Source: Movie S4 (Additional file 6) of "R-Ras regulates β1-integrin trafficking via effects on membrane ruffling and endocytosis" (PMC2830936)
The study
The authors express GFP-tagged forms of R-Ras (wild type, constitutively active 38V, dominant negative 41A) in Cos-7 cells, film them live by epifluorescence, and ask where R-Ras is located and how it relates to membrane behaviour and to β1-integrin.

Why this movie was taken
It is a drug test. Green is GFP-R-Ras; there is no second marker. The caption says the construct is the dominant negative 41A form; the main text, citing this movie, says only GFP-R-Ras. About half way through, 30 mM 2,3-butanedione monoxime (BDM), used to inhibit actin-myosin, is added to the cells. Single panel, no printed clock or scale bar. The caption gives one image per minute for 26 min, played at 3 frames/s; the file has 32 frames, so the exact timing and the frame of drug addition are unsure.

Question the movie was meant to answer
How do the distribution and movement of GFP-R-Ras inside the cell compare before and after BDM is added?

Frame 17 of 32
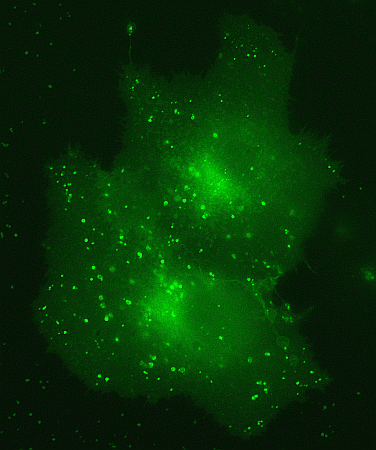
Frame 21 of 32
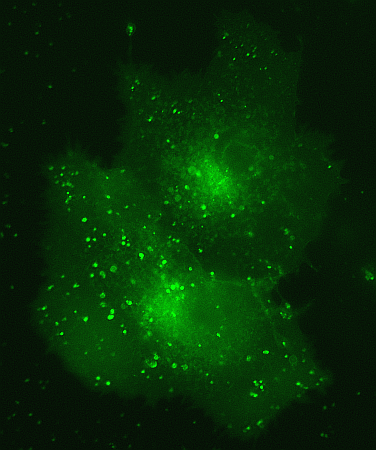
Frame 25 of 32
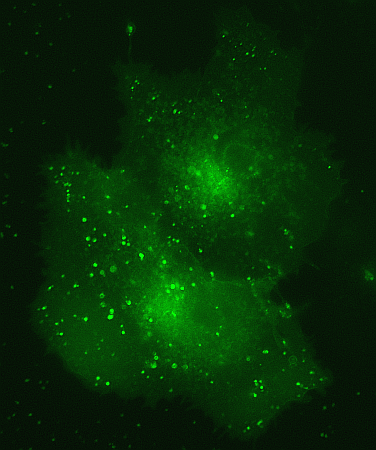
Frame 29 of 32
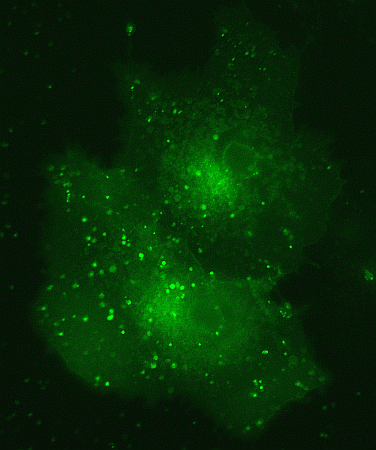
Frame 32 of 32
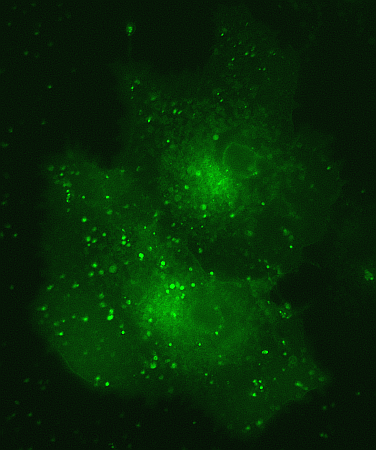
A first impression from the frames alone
The nuclear outline shrinks too much for simple rounding unless the nucleus was extremely flat. Seen in frames: the upper nucleus is a wide oval in frames 12-16; from about 20-21 a thin R-Ras-positive rim encloses a rounder outline about half as wide, kept when focus moves up at 29 and 32. The lower nucleus also shows a smaller outline at 29 and 32. Inference by geometry: if both in-plane axes halve and volume is constant, the height must rise fourfold; a disc-like ellipsoid becomes a sphere of half its width only if its original height was about one eighth of its width. So the outline may be a section near the nuclear top, the nucleus may have lost volume, or the ring may be a vacuole or ER-bounded space instead of the nuclear edge. Established knowledge: actin cables over the nucleus keep it flat in spread cells, and losing them raises it.

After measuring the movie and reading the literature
Nucleus outline abruptly shrinks around drug addition
In one cell of one movie, around the time an actin-myosin drug was apparently added, the outline taken for the nucleus gave way within a few frames to a ring about half as wide or less; rounding of the nucleus is the likeliest reason, but neither its height nor its identity was tested.

What could not be tested comes first: this is one plane and one colour, with no DNA or envelope label and no vehicle control. Nuclear height, volume and even the identity of the ring are therefore inferences. The count is one secure cell of two, in one movie.

In spread cells the nucleus is flattened by the cell's shape and actin. Here two such cells are filmed as BDM, an actin-myosin inhibitor, is added. The first reader saw a nuclear outline replaced by one about half as wide and argued that rounding alone could hardly explain it.

In the upper cell the observation holds. The outline is steady for 16 frames at about 64 x 56 px, then falls to 49% of its area in frame 17, 24% in frame 18, and settles near 19%. It begins earlier than reported, just after a one-frame rise in background that may mark the addition. In the lower cell a smaller outline is visible, but a cytoplasmic control position gives an equally strong ring late in the movie, so it is not counted.

Is it focus? Specks on the glass are steady through the event and lose half their peak when focus moves at frame 29; the ring keeps its size across that move. Against this, a diffuse blob beside the cell fades over the same frames, so a small shift is not excluded.

Is it the nucleus? The space between old and new outlines takes on cytoplasm-like texture while the core stays fairly smooth. Against this, a weak rim persists at the old radius, and dark crescents lie between it and the ring. A separate structure within an unchanged outline remains possible.

The geometry is correct: at 0.43-0.5 of the old width, a constant-volume sphere needs a starting height of only 8-12% of width. With an assumed ordinary height, volume loss, a section below the widest level or a tall shape must be added. Perinuclear fluorescence in the upper cell also falls 30% in four frames, which rounding alone does not predict.

Rounding of the upper nucleus is the best account, at about 55%. The paper's passages on BDM report only arrested trafficking. Taller nuclei after myosin inhibition are known (PMC6726894); what is left as new is the speed and size of the change in one cell. A z-stack with DNA and lamin labels, with vehicle and osmotic controls, would decide.

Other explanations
1. Ring is a separate structure (vacuole, indentation or ER-bounded space) over or in a nucleus that still has its old outline: about 20%. For: a rim maximum persists at the old radius; dark crescents lie inside the old oval outside the ring; no nuclear marker; R-Ras-ringed compartments exist. Against: edges move inward from the old outline in the kymographs; the annulus turns granular.
2. Focus or stage shift at drug addition: about 15%. For: a diffuse out-of-focus blob beside the cell fades with nearly the same timing, 35.3 (frame 16), 16.7, 14.5, 10.1, 8.9, then about 6; fine organelles come into view together. Against: specks steady over frames 16-19; the large outline does not return with the focus change at 29. The blob barely recovers then (4.9-7.5), so it may have been moved. A shift through symmetric defocus is not excluded.
3. Substantial nuclear volume loss, acute cell damage or local osmotic shock as main cause: about 10%. For: upper perinuclear fluorescence falls 30% in four frames (1006 to 702) while a lobe of the lower cell brightens 26 to 43. Against: shrinkage at fixed proportions would need over 85% volume loss (inference); 30 mM solute is a small osmotic step if well mixed (established knowledge).

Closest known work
Nearest opened: PMC6726894 (passages). Blebbistatin, a myosin II inhibitor, raises nuclear height, attributed to loss of the actin cap; its volume comparison found no significant change. Same: myosin inhibition gives a taller nucleus. Differs: fixed cells after hours, another drug. Left as new: only the time course and the size of the in-plane change, in one cell.
PMC5730574 (passages): stretch flattens nuclei at constant volume under the actin cap; cites gradual nuclear volume reduction with folding on cell detachment. Differs: stretched lamin-labelled fibroblasts.
PMC8730821 (passages): nuclear shape changes at constant volume and lamina area, 20-40% excess area in rounded fibroblast nuclei; predicts that removing cytoskeletal forces does not make an elongated nucleus circular. Rapid rounding in a still-spread cell would sit uneasily with that, if it is rounding.
PMC5974301 (abstract only): fewer apical perinuclear actin cables, higher nucleus.
No paper on BDM and nuclear shape appeared in the searches; this is a limited search.

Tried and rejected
Frame blending at 17: residual 11.8, like an ordinary frame (12.1 at frame 11), so no sign of an interpolated frame. Drift: slow, 0.6 px step at frame 17. Saturation: 136-1234 pixels per frame in the whole image; its position relative to the nuclear edge was not mapped. First blob measurement used the wrong position and was discarded, redone in a check. Three cytoplasmic null centres: one turns ring-like late, so the lower ring is not claimed. Nuclear fits in the S10 file (areas jumping between 1934 and 4541 px for one nucleus) were unstable and not used.

